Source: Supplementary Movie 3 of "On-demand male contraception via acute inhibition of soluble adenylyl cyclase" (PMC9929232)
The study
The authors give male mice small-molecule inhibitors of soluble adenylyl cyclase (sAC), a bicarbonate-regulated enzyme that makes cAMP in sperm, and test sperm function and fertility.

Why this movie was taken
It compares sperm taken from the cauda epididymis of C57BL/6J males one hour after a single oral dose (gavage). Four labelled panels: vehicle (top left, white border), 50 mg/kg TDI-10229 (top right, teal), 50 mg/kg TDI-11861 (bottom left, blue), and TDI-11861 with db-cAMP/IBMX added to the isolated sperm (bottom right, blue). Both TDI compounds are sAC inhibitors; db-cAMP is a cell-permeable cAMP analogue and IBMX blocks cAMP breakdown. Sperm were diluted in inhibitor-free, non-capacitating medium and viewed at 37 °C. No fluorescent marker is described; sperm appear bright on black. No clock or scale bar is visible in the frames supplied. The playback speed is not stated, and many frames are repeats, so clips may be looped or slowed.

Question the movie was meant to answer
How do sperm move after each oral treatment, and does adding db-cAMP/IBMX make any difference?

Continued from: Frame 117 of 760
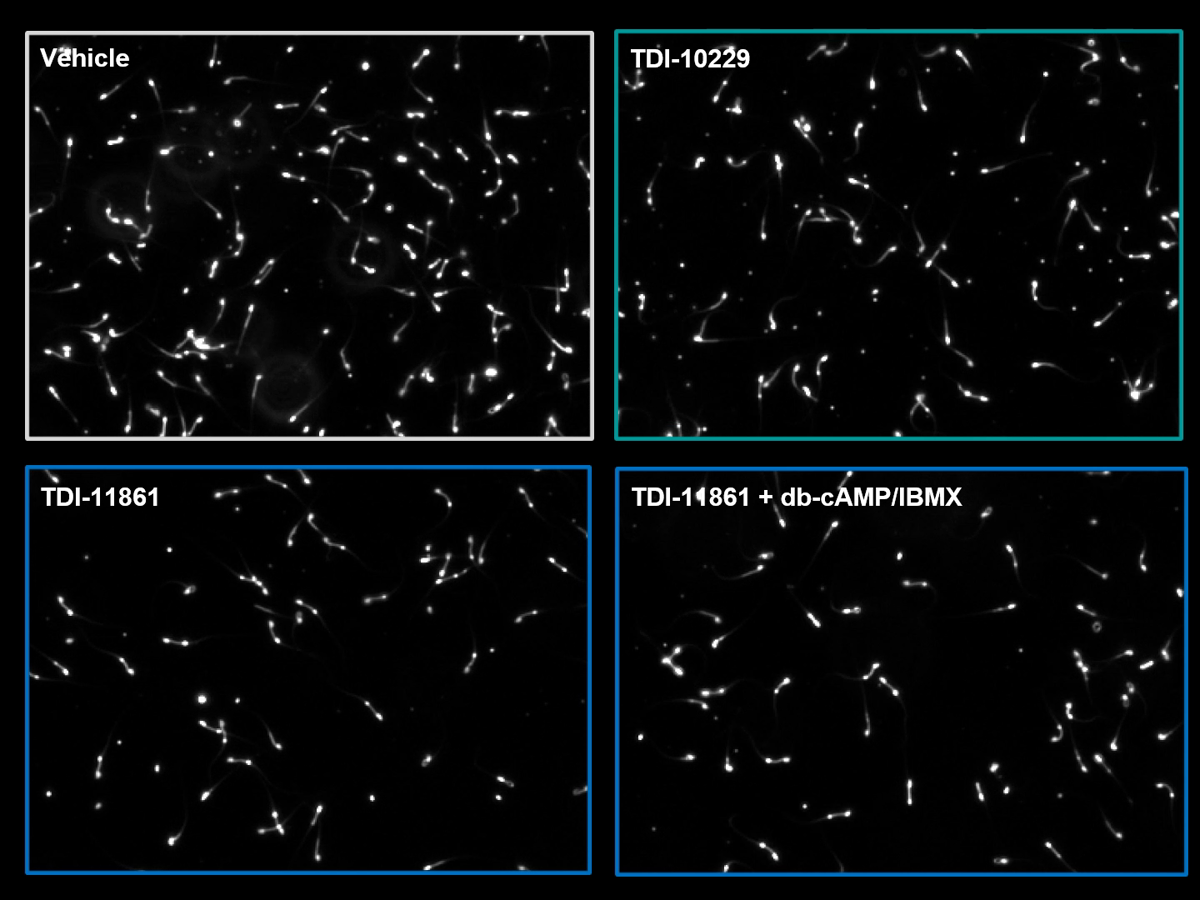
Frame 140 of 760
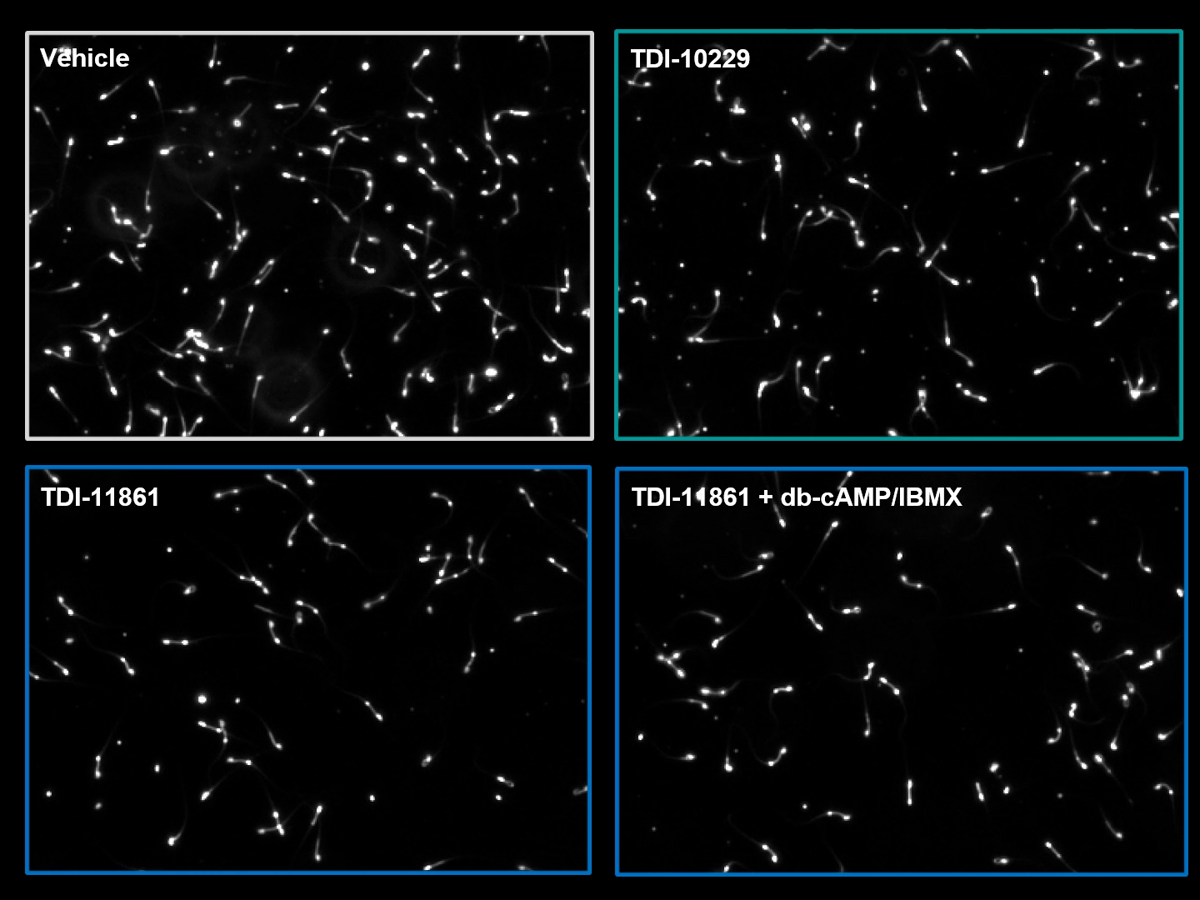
The flagellar contrast is the same, because the movie replays the same short stretch of sperm behaviour. Between these views, TDI-10229 sperm swim through the lower field and re-bend their tails, and several db-cAMP/IBMX sperm turn or travel, while most TDI-11861 flagella hold one curve. Yet by the end, swimmers in every group lie almost where they began, with nearly the same tail shapes. Independently beating cells would not retrace their paths together, so this is a looped clip.

Repeated views therefore add no evidence that the block lasts, and a cell's return to an old pose is not beating. What each pass does show, frame to frame, is genuine: the mid-field TDI-11861 sperm alternates its midpiece bend while turning and creeping forward, so a few of these axonemes work.

The evidence within one pass still stands. Most TDI-11861 axonemes are quiet, and added cAMP signalling is associated with more movement, which fits sAC still being inhibited at sampling. The movie cannot show whether sAC recovers later.

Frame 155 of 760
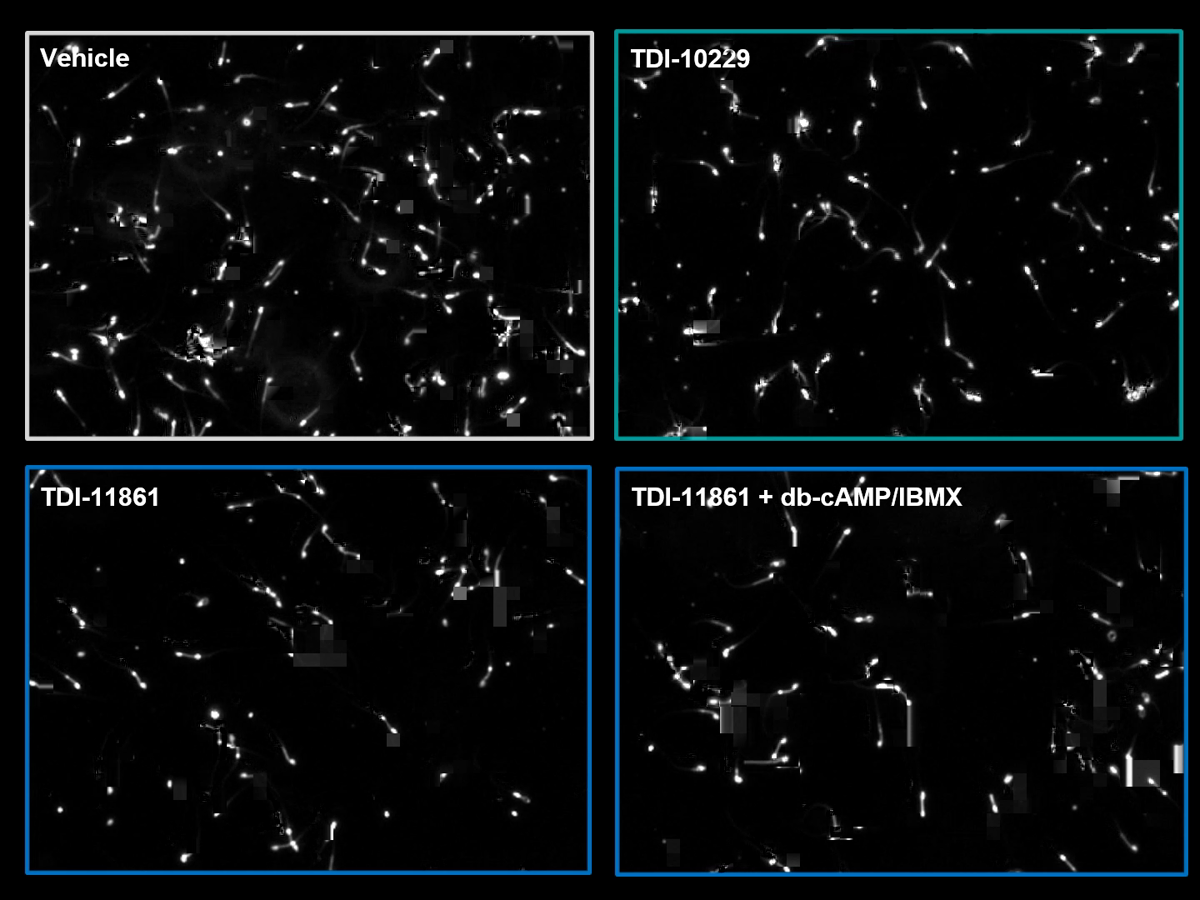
After db-cAMP/IBMX, a subset of TDI-11861 sperm beat vigorously and make headway. One near the upper middle alternates its bend as it swims up past a stationary particle, another advances toward the upper edge, and the central group opens and closes. Alternating bends need dynein activity to switch sides of the axoneme, so the rescued cells have a working beat cycle, and their movement past fixed particles shows that it produces thrust. Most of their neighbours do not respond.

TDI-11861 sperm without added cAMP mostly keep their curves and positions, while TDI-10229 sperm near the lower edge repeatedly flex and travel, including the clustered ones. Vehicle sperm stay mixed.

At the end, the sequence is re-spliced: swimmers jump back to an earlier arrangement, and sperm and inert particles in the vehicle and TDI-11861 groups are offset together, which is not swimming. The final blocky smears are compression, not clumping or damage, and add no evidence about motility.

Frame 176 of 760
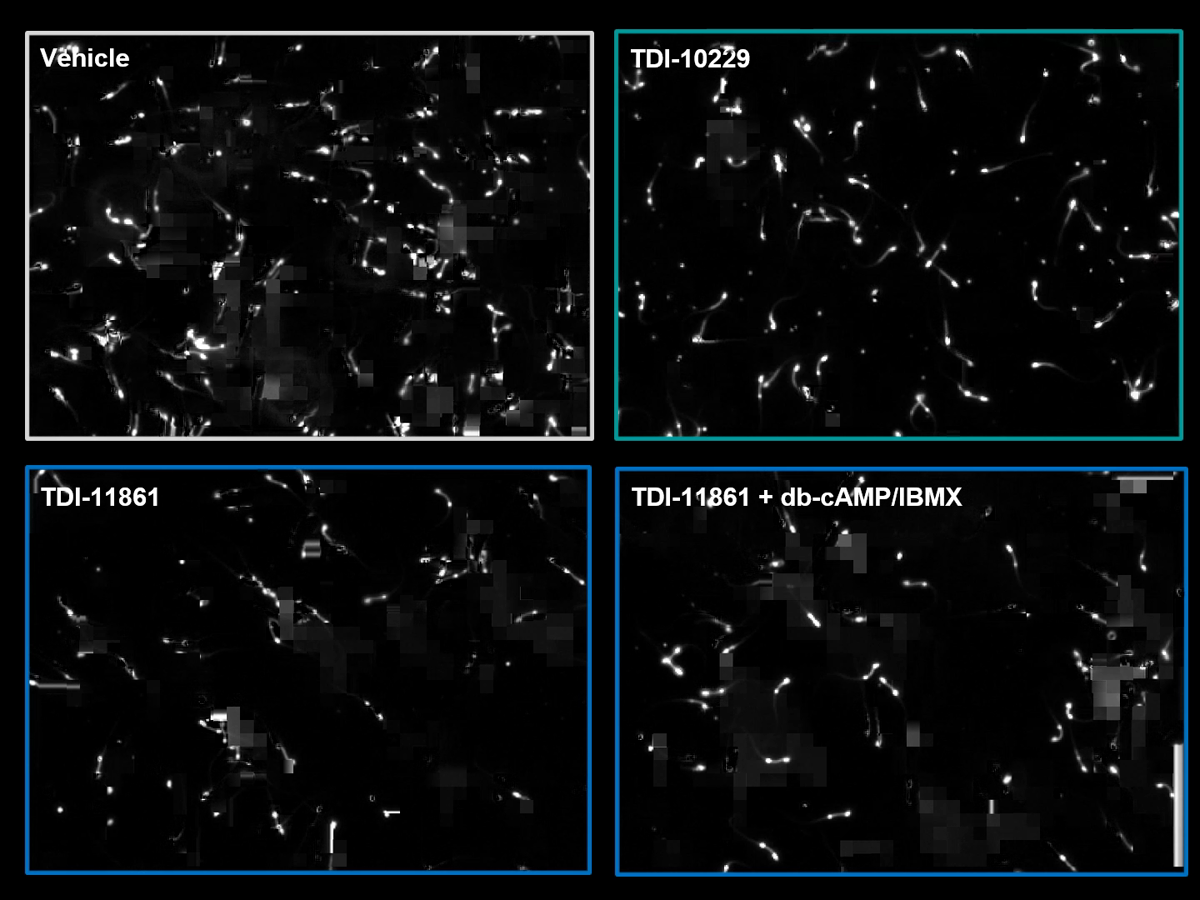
TDI-10229 sperm give the clearest view of a working beat here, because their picture stays mostly readable. Across the lower field, cells straighten, curve again and advance head first in different directions, and farther up one swims down until it meets a neighbour that never moves, then passes beyond it. Resting cells and free particles hold their places, so each flagellum is acting independently and flow is not carrying them. This fits dynein activity alternating across the axoneme, with cAMP probably available again in many, but not all, of these cells. At the end they jump back to the start of the same clip, which is not swimming.

With db-cAMP/IBMX, sperm again re-bend and take new positions among fixed neighbours, though damage to the picture makes this weak support for rescue downstream of sAC. TDI-11861 sperm without it mostly keep their places where they can be followed. Compression now erases or freezes parts of the vehicle and both TDI-11861 panels, so stillness or disappearance there is weak evidence about motility.

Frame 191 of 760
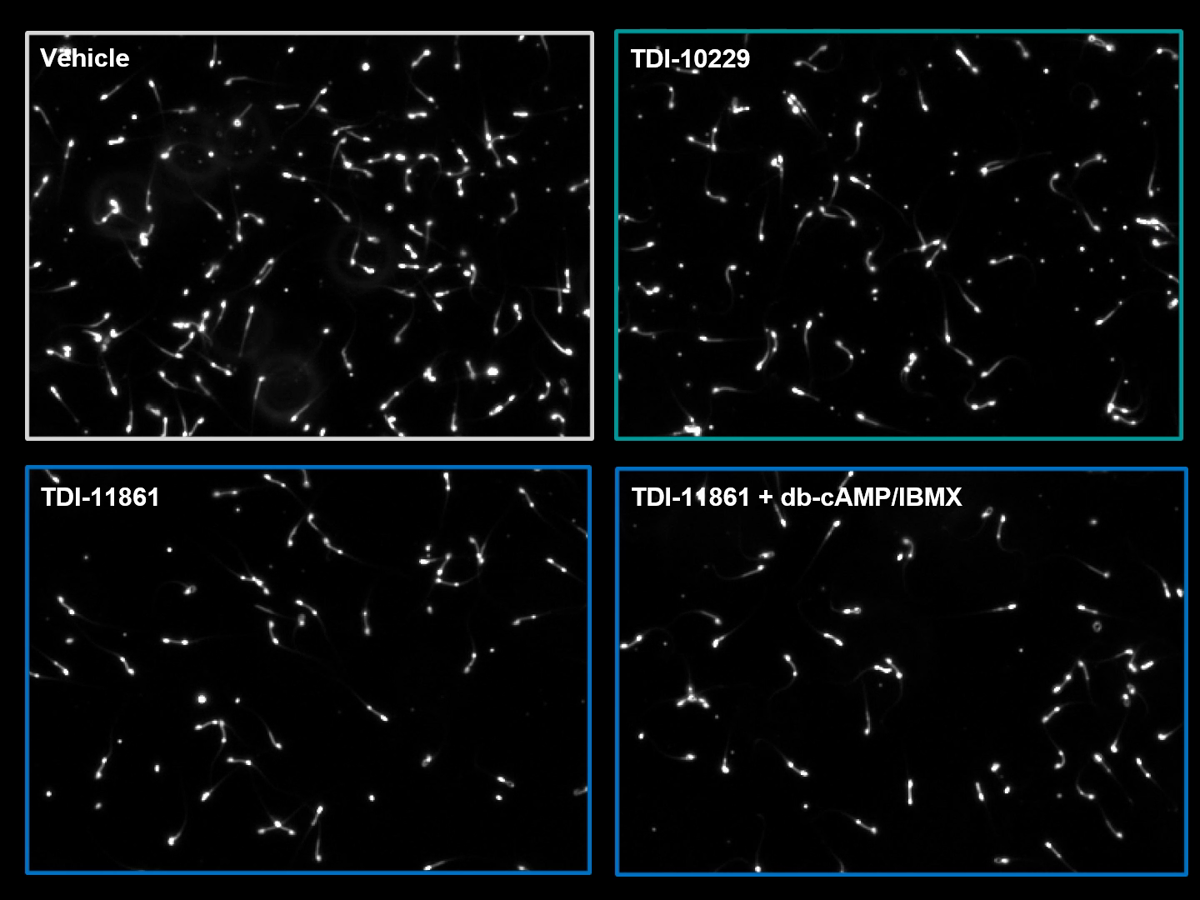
TDI-10229 sperm mostly turn their beat into true forward swimming. Near the lower edge one advances steadily head first with the tail trailing, others head off in different directions, and a head-joined group moves along together as its tails re-bend past a fixed particle. All of this needs dynein activity to alternate across the axoneme. The minority that stay still lie among the swimmers, so they are silent or stuck rather than out of reach of the medium.

After db-cAMP/IBMX, the rescued sperm beat and progress. An upper cell alternates its bend as it swims past a stationary particle, others move off from the side group, and a central pair opens and folds while staying together. Several straight-tailed neighbours never change, so restored cAMP signalling moves only part of the population.

With the picture clear again, the TDI-11861 and vehicle sperm are intact, so their apparent loss was compression. Most TDI-11861 flagella then hold their curves, still fitting too little cAMP, though a mid-field cell turns to a new heading as it beats. Many vehicle cells also stay put.

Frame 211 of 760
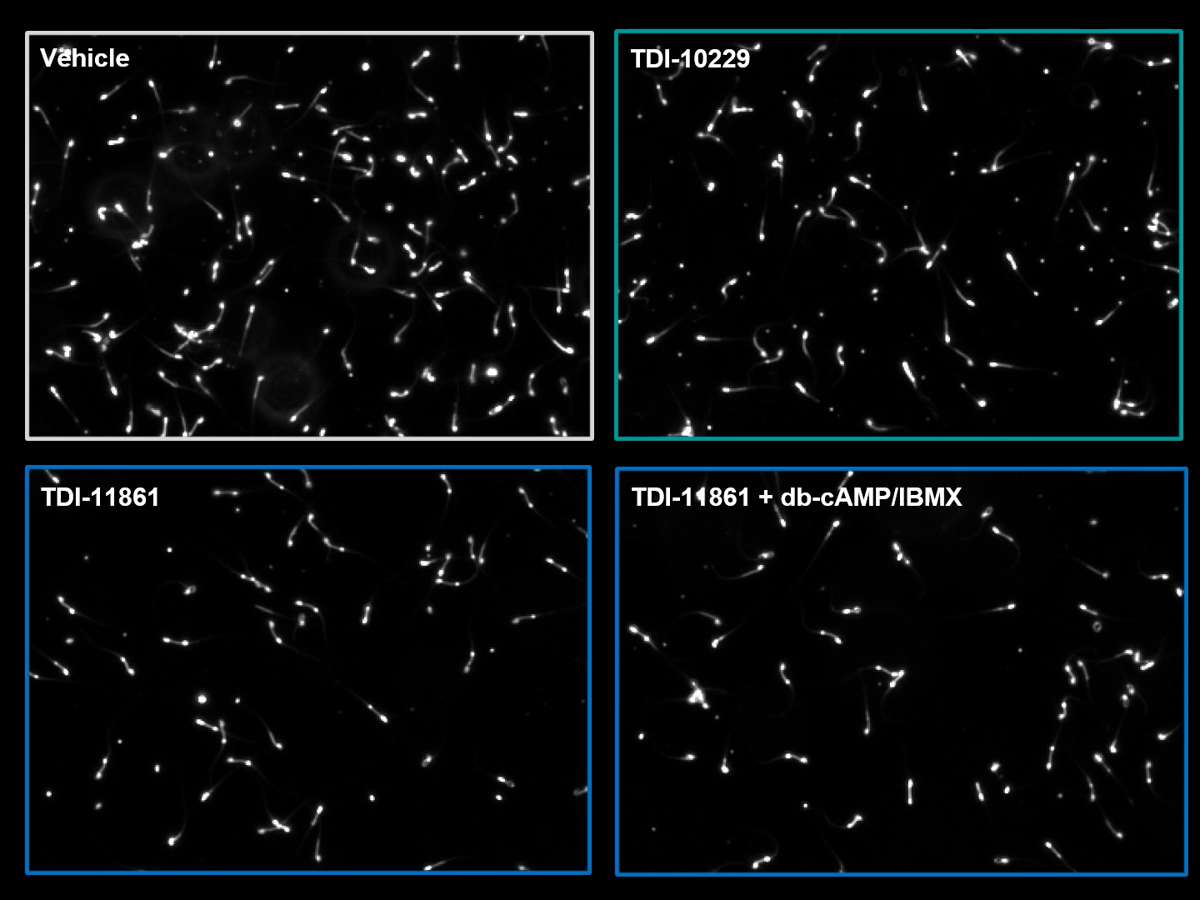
TDI-10229 sperm beat and travel on both sides of a clip restart that falls in the middle of this stretch. In the lower field, one goes steadily head first, its trailing tail changing curve, while others re-bend and make headway along diverging paths. Quick reversal of curvature points to dyneins bending the axoneme, not a stiff, damaged tail. Straight-tailed neighbours never move. cAMP signalling has probably returned to many of these cells, but not necessarily all. Any cell that returns to an earlier place here does so with the restart.

Most TDI-11861 sperm keep their place and curve, with only small shifts in the crowded and lower groups, consistent with sAC still being inhibited. With db-cAMP/IBMX, an upper cell alternates between curled and nearly straight as it advances, a lower one arches and moves on, and the side groups rearrange. Several straight sperm stay fixed, so rescue varies between cells.

About three quarters of vehicle sperm also stay in place while the rest swim or re-bend, so stillness alone does not identify inhibited cells; the comparison rests on how many beat.

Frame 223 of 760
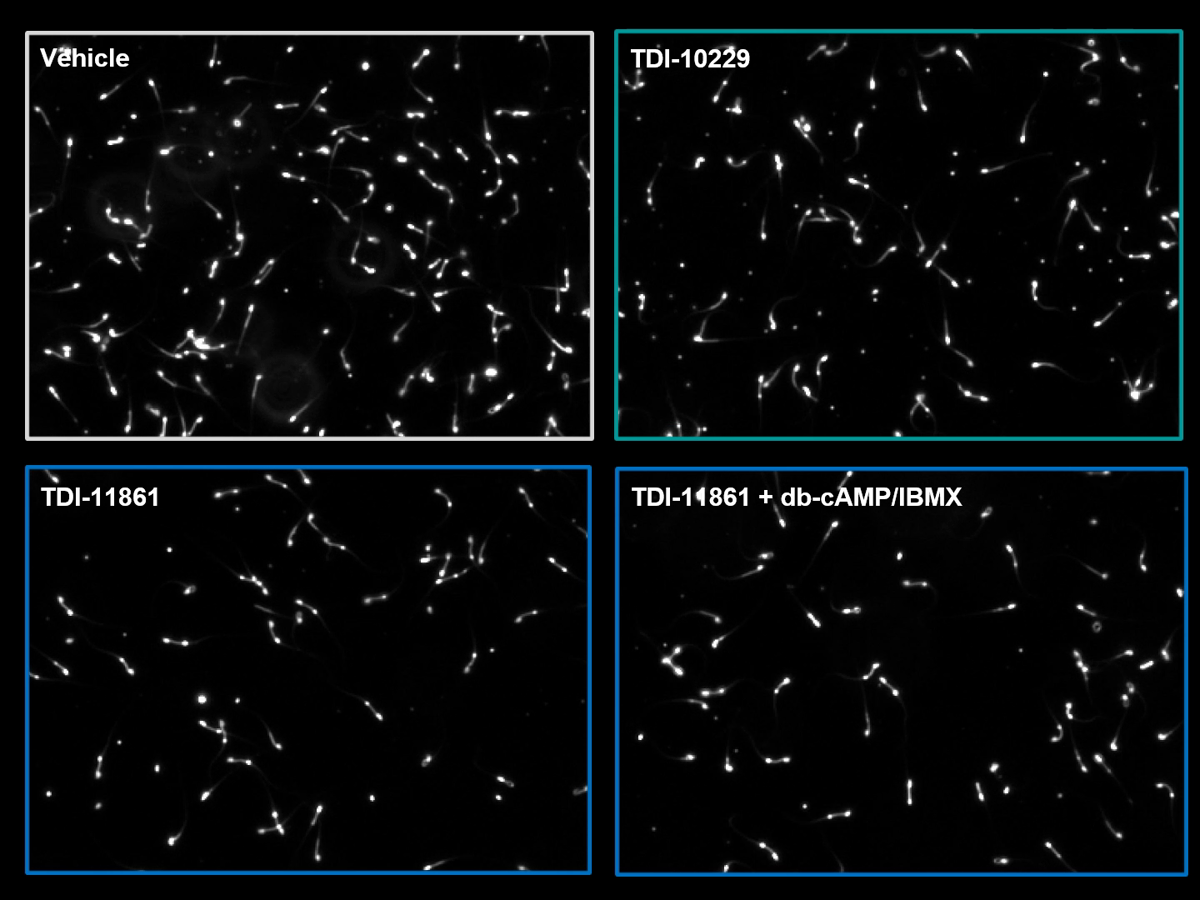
TDI-10229 sperm sustain the beat, and most turn it into progress. In the lower field one sperm advances head first, its trailing tail straightening and curving, while others swim on different headings and the head-joined group moves along as its tails flex. Dyneins switching sides along the axoneme explain both the bending and the travel. Just before the end, swimmers jump back against their own heading while inert straight-tailed cells stay put. A flagellum could not reverse that way; the clip has restarted, so only movement before the jump counts.

With db-cAMP/IBMX, an upper sperm re-bends repeatedly and climbs past a stationary particle, the side group spreads, and the central pair closes into a V. Straight-tailed cells nearby never respond.

Among TDI-11861 sperm, the mid-field cell points lengthwise and flexes its midpiece, and the upper-edge cell swings to lie along the edge, but most flagella stay silent, consistent with low cAMP. Their return to old poses in the last view is the restart. Vehicle sperm again include both swimming and still cells.

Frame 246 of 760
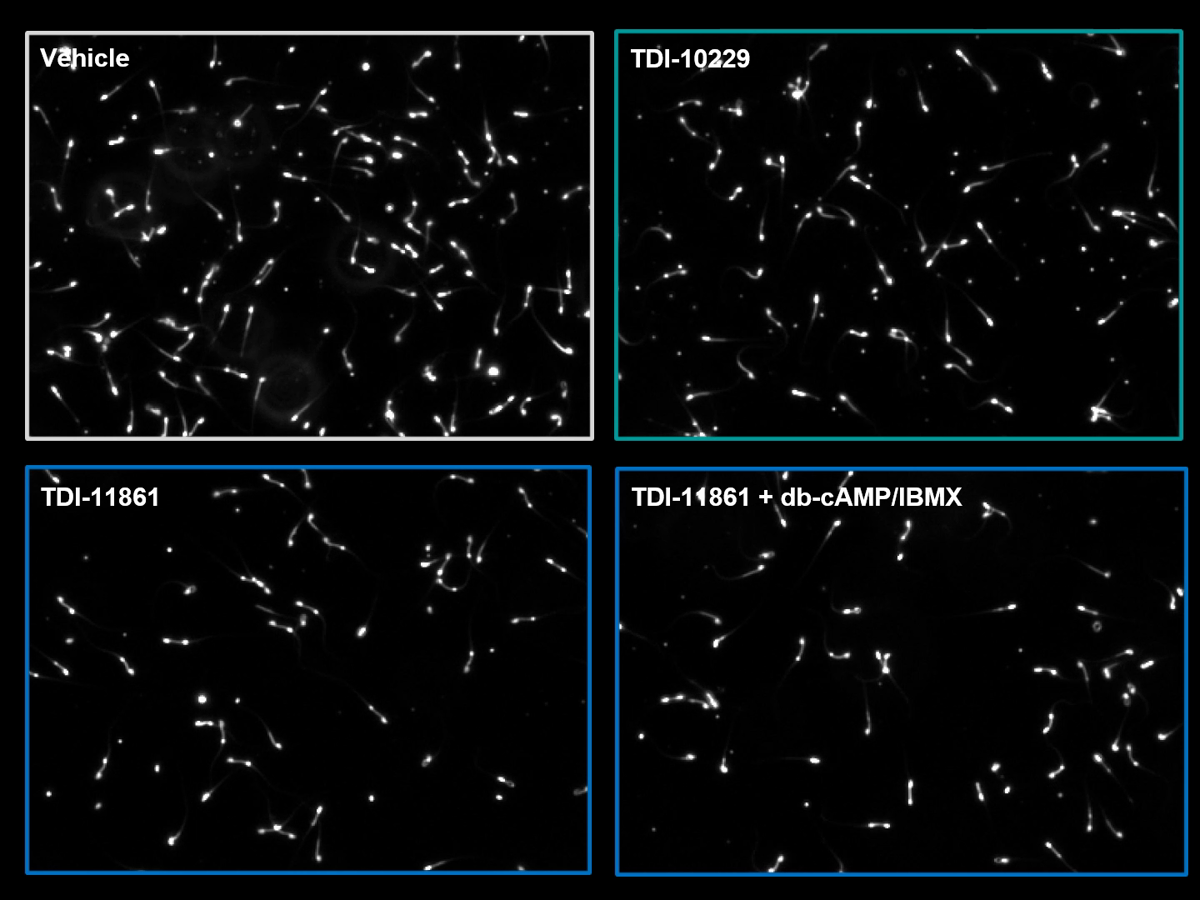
TDI-10229 sperm convert the beat into real forward travel in most cells, with no restart visible in this stretch. One crosses open fluid in the middle of the field, advancing steadily while its trailing tail changes curve from side to side. Another enters from the lower edge and keeps heading inward, and a third travels the opposite way to a neighbour, so flow cannot be carrying them. Sperm joined at their heads travel too: a pair climbs about four head-to-midpiece lengths and a larger group about two, while straight-tailed cells nearby hardly move. Sustained progress needs bends to travel repeatedly along the axoneme, which fits cAMP signalling having recovered in these cells.

Among TDI-11861 sperm, a mid-field cell beats while turning from crosswise to lengthwise and one of the crowded cells sweeps its tail, but most flagella stay silent. This pass repeats earlier ones, so it is the same turn seen again.

With db-cAMP/IBMX, several cells advance two to three lengths as they bend, while fixed neighbours again show incomplete rescue. Vehicle sperm remain mixed.

